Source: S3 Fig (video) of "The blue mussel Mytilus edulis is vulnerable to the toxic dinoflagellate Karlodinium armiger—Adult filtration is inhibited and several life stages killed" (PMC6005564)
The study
The authors expose adult mussels, embryos and trochophore larvae to a laboratory culture of K. armiger (strain K-0668), a toxin-producing, mixotrophic alga that combines photosynthesis with food uptake. They measure adult clearance rate and the mortality of the different life stages.

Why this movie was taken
It belongs to the visual observations on early life stages. Trochophore larvae, sampled 22–26 h after fertilisation, were added to a 24-microwell plate with K. armiger at high concentration (4.3·10^4 cells per ml), chosen so that any effect would show quickly. Algae were starved of prey for at least 48 h beforehand. Filmed through an inverted microscope (Olympus CK40) with a Canon Mark III camera; no fluorescent marker is described. A single round field of view is shown, with a printed title at the start naming the larva and the alga. Frame interval, magnification, scale and elapsed time are not given; many frames are repeats, and whether it is one continuous shot is not stated.

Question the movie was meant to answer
How do trochophore larvae and K. armiger cells behave when they are placed together?

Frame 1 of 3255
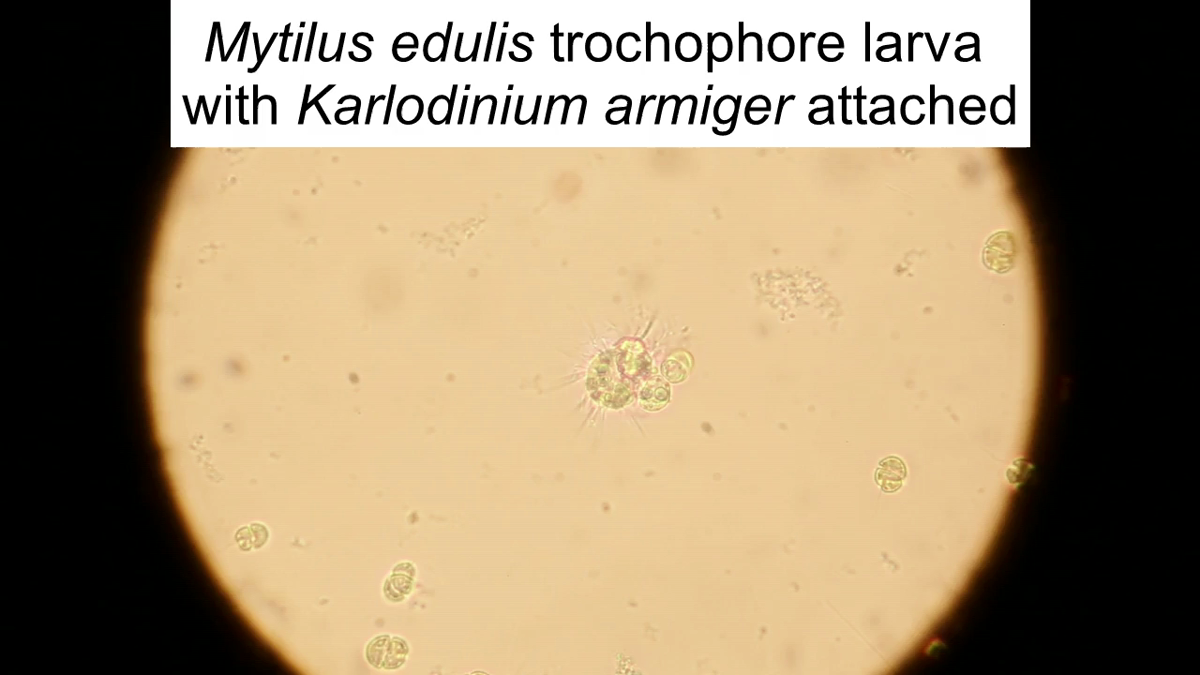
The system is a predator–prey encounter in which size does not decide the roles. A *Mytilus edulis* trochophore is a non-feeding or barely feeding larva, about a day old, that swims with cilia, chiefly the prototroch band and an apical tuft, while living largely on egg reserves. *Karlodinium armiger* is a naked dinoflagellate that photosynthesises but also eats. In other work it immobilises prey with toxins, gathers on it and sucks out its contents through a feeding tube, the peduncle. These algae have been starved of prey, so the experiment asks whether they ignore the larva, harm it, or feed on it.

Contact has already been made. The larva, fringed by projecting cilia, has at least two rounded dinoflagellates pressed against one flank, and a third bright-edged body may be another alga lying over it. Other *K. armiger* remain free nearby, their transverse groove dividing each cell in two and their pigmented plastids visible without stain. The larva looks only about twice as wide as an alga, small for a trochophore, so it may already have lost tissue, though no scale is given. A still frame cannot show whether the cilia beat or whether the attached cells are feeding; loose granular clumps are of unknown origin.

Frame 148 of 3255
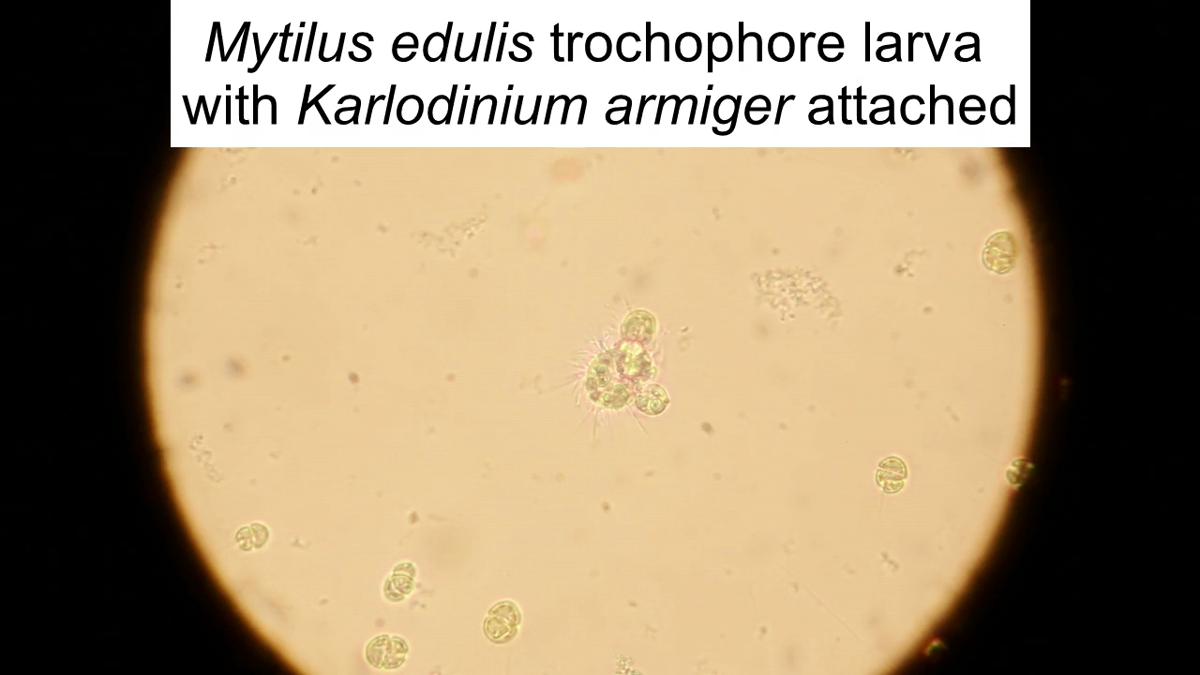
One attached *Karlodinium* works its way over the larva while the other stays put, and the larva's cilia keep moving. The outer alga starts against the flank, turns from round to two-lobed and back as it goes, and within about fifty frames has travelled round to the neighbouring ciliated edge. It can be followed step by step, so it is one cell creeping or swinging on a short tether, not one leaving as another arrives. It then rocks in its new place, while the second alga turns and swings slightly outward near the end. Such movement would suit a cell probing for a feeding site with its flagella, but no peduncle or transfer of contents is visible.

The trochophore neither swims nor rotates. Its cilia are nevertheless in different positions in almost every view, while debris nearby is fixed, so they are probably beating and not arrested. A larva that beats without moving is alive but held or too weak to lift off, by adhesion to the well floor, by its riders, or by toxin; the movie does not separate these. The bright-edged body moves with neither alga and may be larval tissue after all. Another alga glides slowly into the field, still well short of the larva, while most free neighbours hardly move.

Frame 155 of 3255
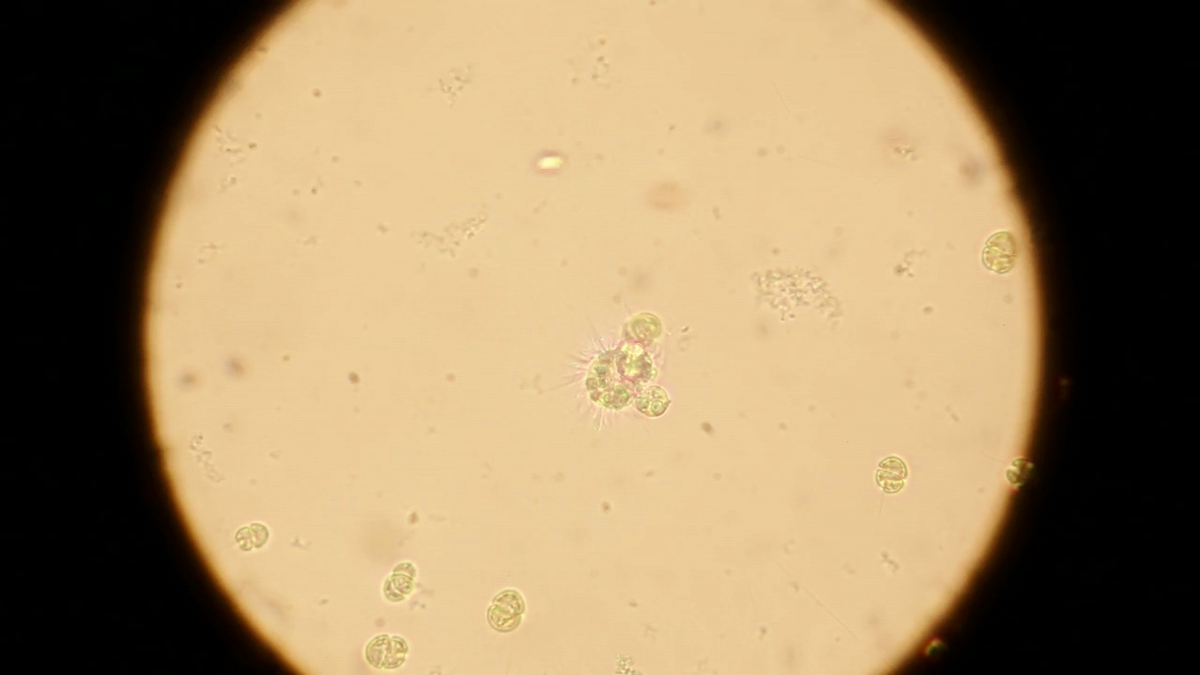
Some *Karlodinium* are swimming freely while others stay on the larva, so attachment is a behaviour of individual cells and not a general loss of motility. A bright, defocused body, probably an alga swimming in another focal plane, travels about two alga lengths away from the trochophore within a few frames, changing from a rounded to a more elongated outline, as a rotating dinoflagellate might. Other blurred bodies also shift nearby. The free cell drawing closer advances only slightly, far more slowly, perhaps because it is near the well floor.

Both attached algae hold on. The one at the ciliated edge slides slightly outward around the larva, and the other makes only a small turn, which still suits probing or tethered contact. Some larval cilia seem to sit differently, but this is too slight to separate feeble beating from passive bending by the algae. The larva does not move off or visibly shrink, so feeding remains unproven.

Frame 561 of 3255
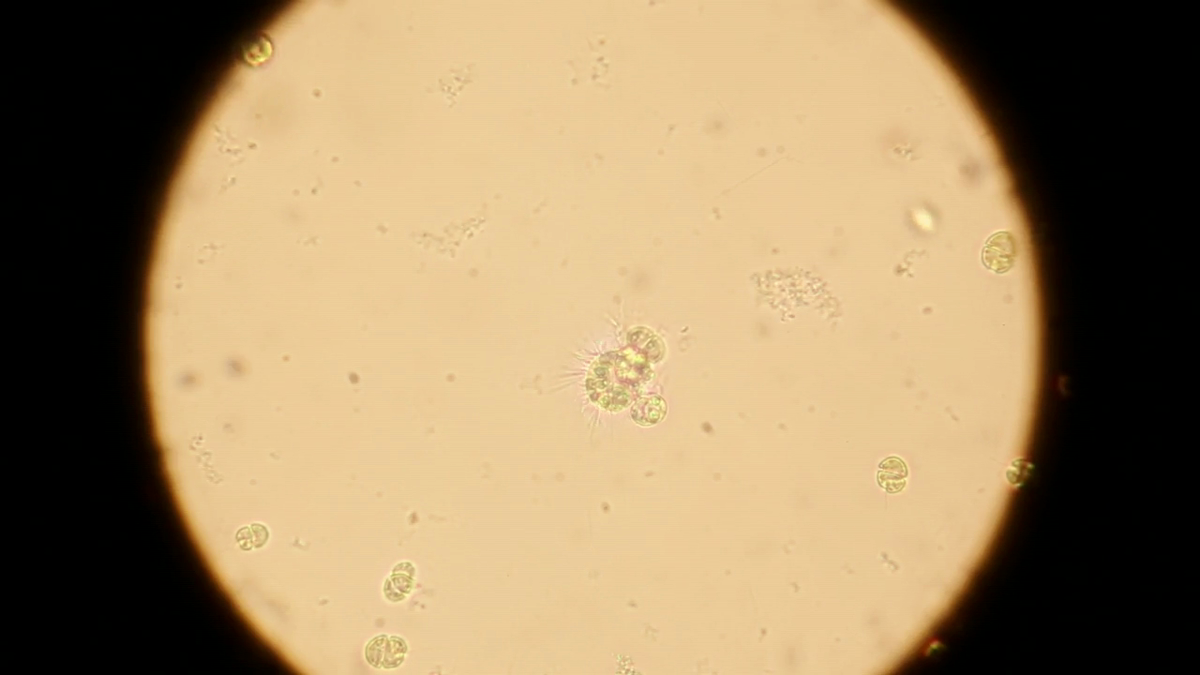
The *Mytilus* larva is alive enough to stop and restart its cilia, although it still does not swim. For most of the interval its cilia are blurred and change position from view to view, as beating cilia would. At about frame 235 they abruptly stand out as long, straight, separate strands, and the body tilts slightly at the same moment. They hold that pattern for some thirty frames, then bend one by one and by about frame 300 are blurred again. Such a pause and recovery resembles the spontaneous, nerve-driven ciliary arrests of annelid larvae (PMC5531833); whether this larva's arrest is nervous, a reaction to the algae, or toxin damage is not shown.

The two attached *Karlodinium* keep their hold throughout, turning repeatedly and shifting by less than their own width. The upper one ends closer against the larva with its groove in view, which fits beating flagella on a cell held by adhesion or a short tether. Neither beating nor the pause shakes them off or lets them spread.

The alga I described as drawing closer leaves its place early, and a defocused cell, probably the same one, soon lies beside the larva's ciliated flank, just before the arrest. It then recedes toward the field's edge without attaching. The larva shows no clear shrinkage, and feeding is still not shown.

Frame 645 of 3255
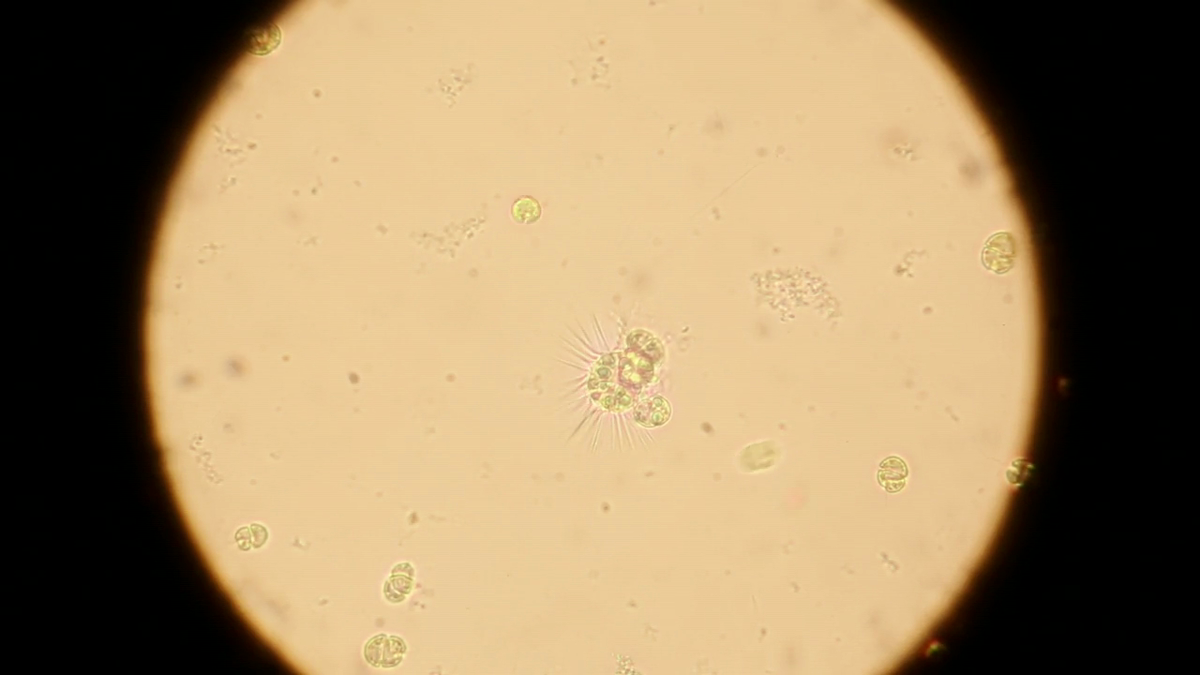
The *Mytilus* larva arrests its cilia a second time. Until about frame 590 they are partly blurred and shift from view to view, so they are beating. Within one short step they become long, straight and clearly separated, the body tilts slightly as it did in the first arrest, and the pattern holds unchanged for about twenty frames. Some cilia then reposition one at a time, but organised blurring does not return by the end. Beating that stops all round the body at once points to a coordinated arrest more than to gradual failure of single cilia, and the earlier recovery means this stop need not be permanent. The tilt could follow from the loss of ciliary thrust.

The two *Karlodinium* keep hold, turning slightly in place, so the arrest neither frees nor visibly helps them. Now sharper, the central body has a firm outline and plastid-like patches, so it is probably a third alga, and my earlier lean toward larval tissue looks weaker. The ciliated part then measures a little under two alga widths, still small for a whole trochophore, so it may be a remnant of a larva.

Several free algae, some smeared by fast swimming, cross nearby without joining, so any attraction is weak at present. Feeding remains unproven.

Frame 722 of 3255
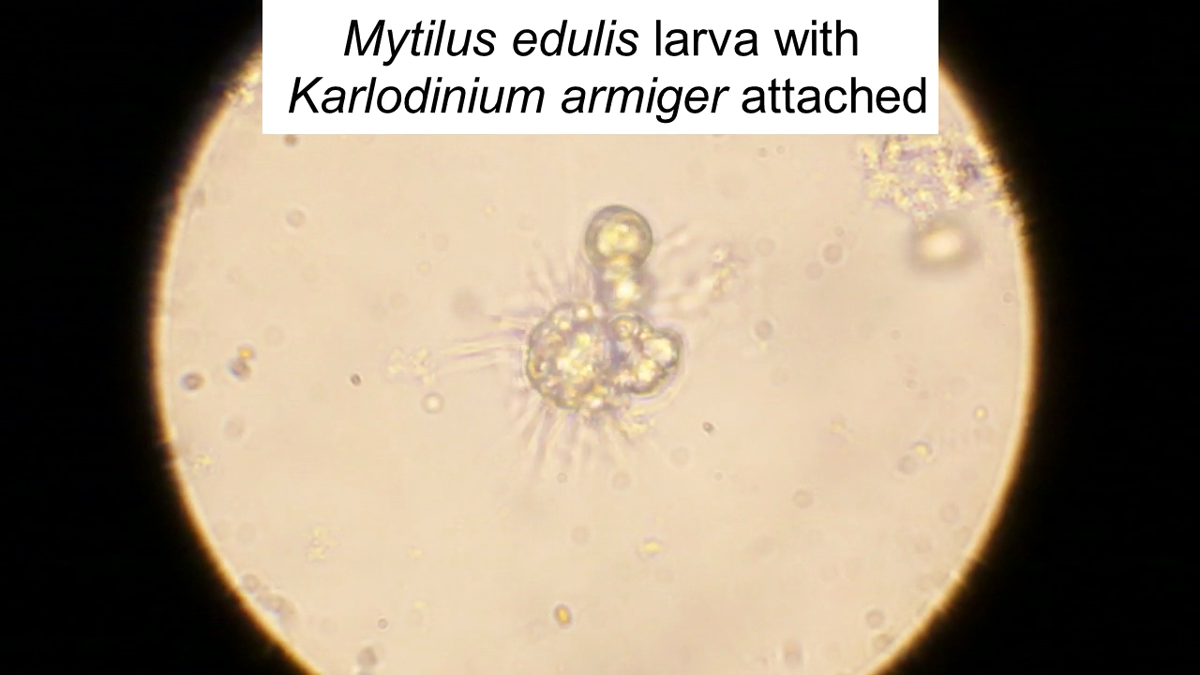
The movie cuts to a *Mytilus* larva at about twice the magnification. The debris around it, a granular clump on one side and small clusters on the other two, is laid out much as in the first scene, so this may be the same larva, but its riders are arranged differently and the elapsed time and order are unknown. One *Karlodinium* stays attached yet active: its outline alternates between round and broader, once with stripes across the cell, while its lower end stays in place. A living cell turning about a fixed attachment, driven by its flagella, explains this better than swelling from ingestion, because it returns to its earlier size each time.

Between alga and larva lies a bright, narrower neck. It may be larval tissue drawn out toward the alga, which would suit peduncle feeding, but it looks thick for a peduncle alone and could be a blurred second cell. No material visibly passes along it.

The larva stays put, lumpy and two-lobed, but its cilia lie differently in nearly every view, so they are probably still beating without moving it. The tissue looks damaged, though the second lobe could be another alga. A free, defocused alga enters late near the granular clump but does not join.

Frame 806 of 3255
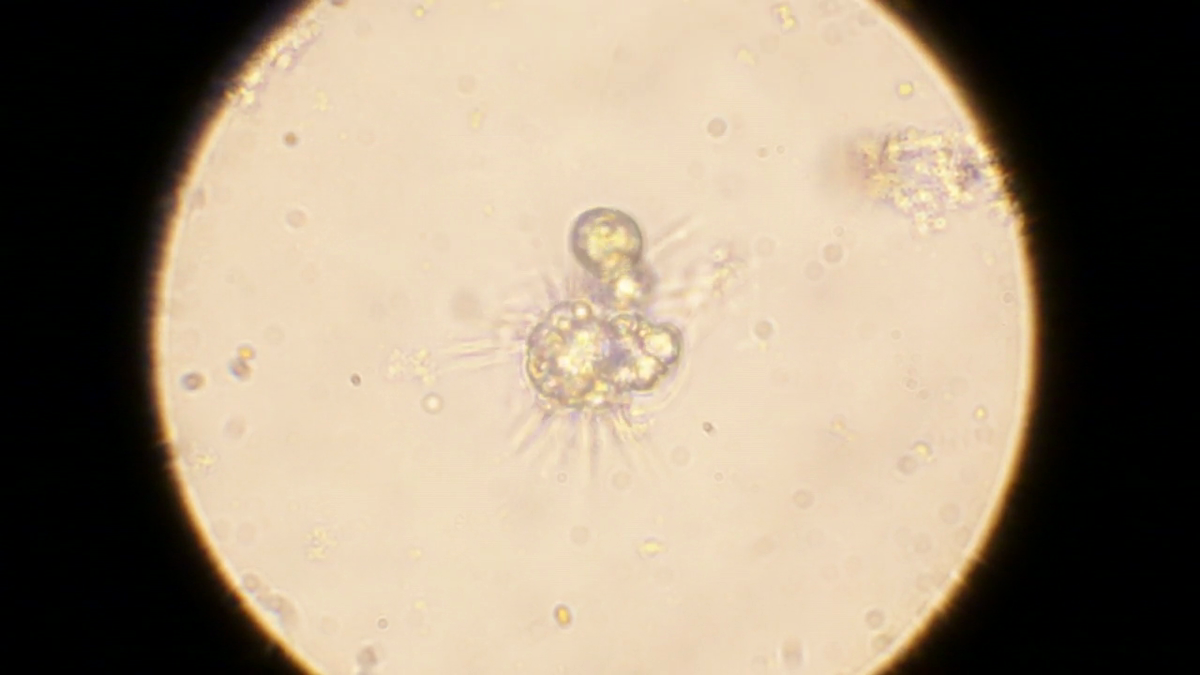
The attached *Karlodinium* pivots on a flexible but firm link to the larva. It stays nearly upright for most of the interval, then by the end leans to one side by a fraction of its width, while the bright base of the neck stays where it was. The neck bends with the alga and does not part, which fits drawn-out larval tissue or a tether somewhat better than a separate cell lying between them, though that is not excluded. The alga's size stays within its earlier variation, so there is no sign of swelling from ingestion.

The free alga swims from near the granular clump to the tips of the larva's cilia, rounded and then elongated as it probably turns or moves fast, and is soon gone. Later blurred bodies may be it or others. Even a close approach therefore need not lead to attachment.

The larva neither swims nor visibly loses volume, but its cilia continue to change position between views while its granules stay still. Beating therefore persists in a larva that cannot leave, and it does not dislodge the attached alga.

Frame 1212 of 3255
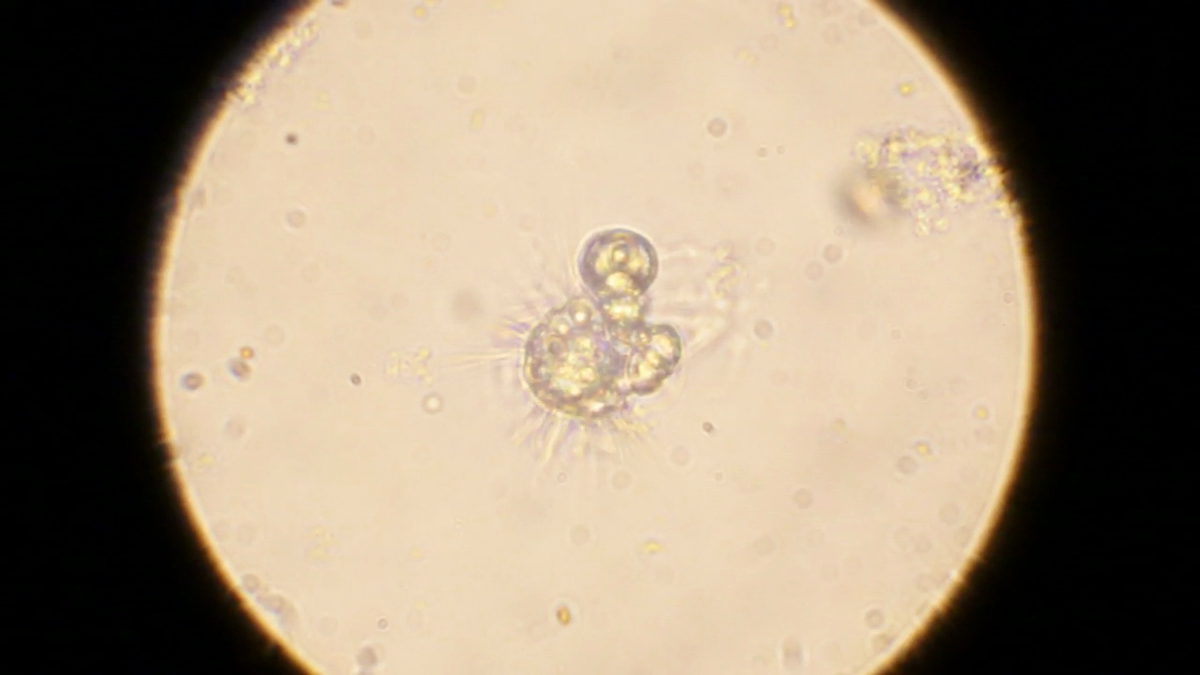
The attached *Karlodinium* and the bright neck beneath it sink toward the larva together, by about a fifth of the alga's width, mostly before frame 1050. The spacing between alga and neck hardly changes, so the neck is not being swallowed or shortened at its upper end; the pair settles into the cleft between the larva's two lobes. That would suit an alga pulling itself and the tissue it holds against its prey, but a tilt of the whole unit would look the same. The alga also looks about a tenth wider from then on, unlike the earlier back-and-forth changes, and a round inclusion inside it becomes clearer. Both could mean a filling food vacuole, as in peduncle feeding described for this species in other work, but they appear as the focus is readjusted, and a nucleus or plastid would look similar. No flow of contents is visible.

The larva does not swim away. Its lobes look slightly different in outline, probably through tilt or focus, while its cilia keep changing position between views, so beating probably continues. Blurred free algae pass by, but none joins.

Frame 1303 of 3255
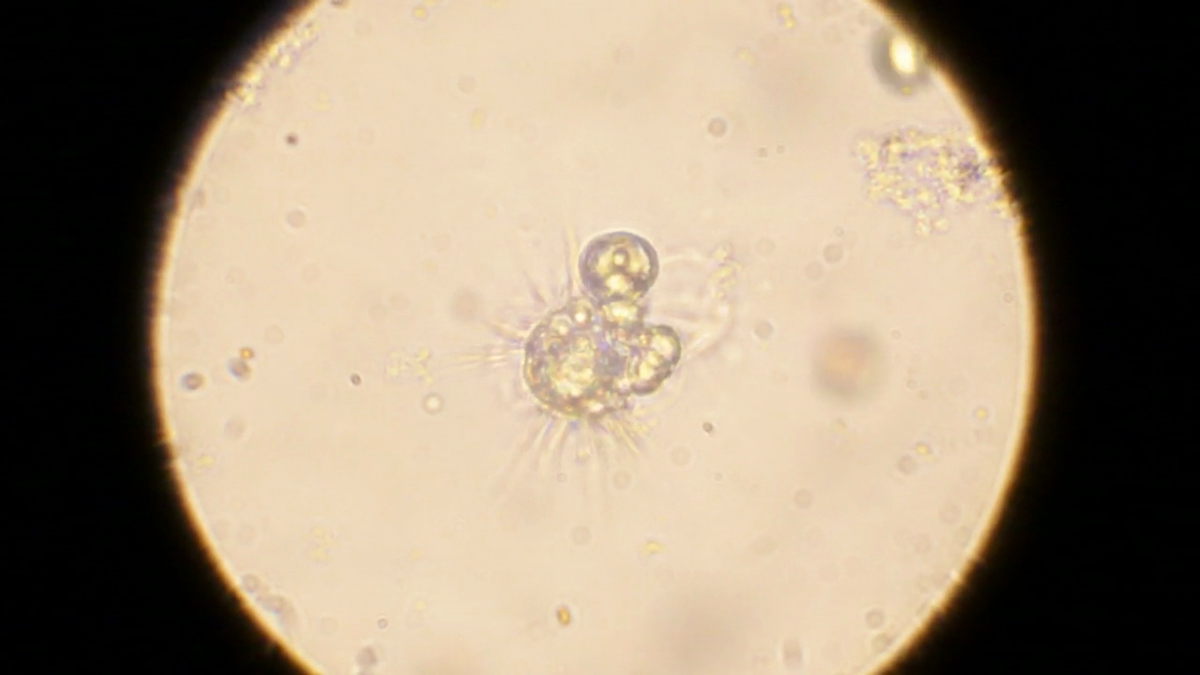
The attached *Karlodinium* has stopped closing in and simply holds its place. It and the neck rise and fall together by a few hundredths of its width, the larva moves almost as much, and the alga's diameter and round inclusion hold steady. Nothing in this interval adds evidence of ingestion; a cell feeding slowly and one merely anchored would look alike here.

The more telling event is repeated close inspection by free algae. One comes in from the granular-clump side and turns beside the smaller lobe within about its own length. Two blurred cells then lie there together. Next, a cell passes beneath the larva and comes up among the lower cilia to within less than its own length of the body. A cell, perhaps the same one, returns along the smaller lobe, overlaps it in a different focal plane and moves off. Such lingering and return suit prey inspection guided by leaking chemicals, although several chance passers-by could trace the same path. None attaches.

The larva stays put. Its cilia still change position from view to view, so the visitors meet moving cilia, which may be part of why they do not settle.

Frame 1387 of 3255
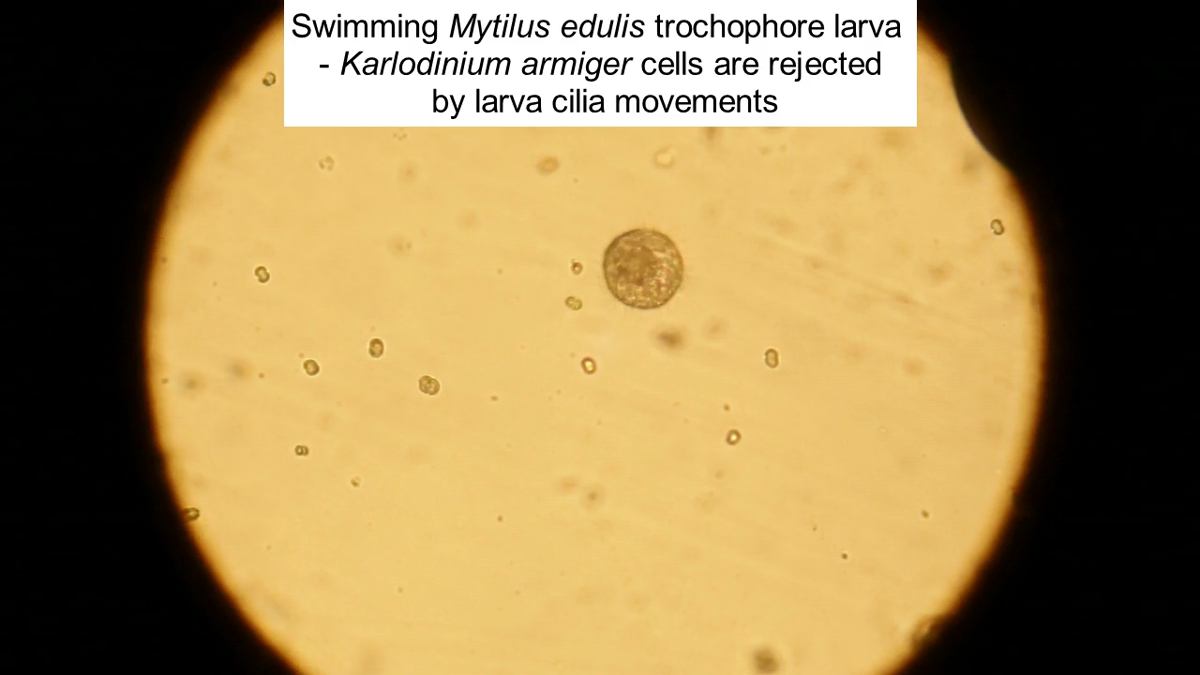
The movie cuts to an intact, swimming *Mytilus* trochophore at lower magnification, and here the larva keeps the algae off. Its body shifts back and forth within a small area, by up to about 40% of its width, while its internal granules change arrangement. It is therefore turning, driven by the short cilia just visible at its edge.

Two *Karlodinium* beside it make no contact. They first come within about one of their own lengths of the surface, then both are displaced outward by about two lengths as the larva swings toward them, changing focus together as if lifted. Afterwards they drift past and one begins to come back, while a small particle next to them stays fixed. Two cells displaced alike suggest a ciliary current more than independent escape, and the title likewise credits cilia movements with the rejection. Another alga, farther off, swims a steady path without reaching the larva.

The larva is about five times as wide as an alga. The earlier ciliated bodies, under two alga widths across, are therefore now more likely damaged remnants than whole larvae. Their cilia also moved, yet algae stayed on them, so beating cilia protect only while the larva is strong enough, or only before an alga has taken hold.

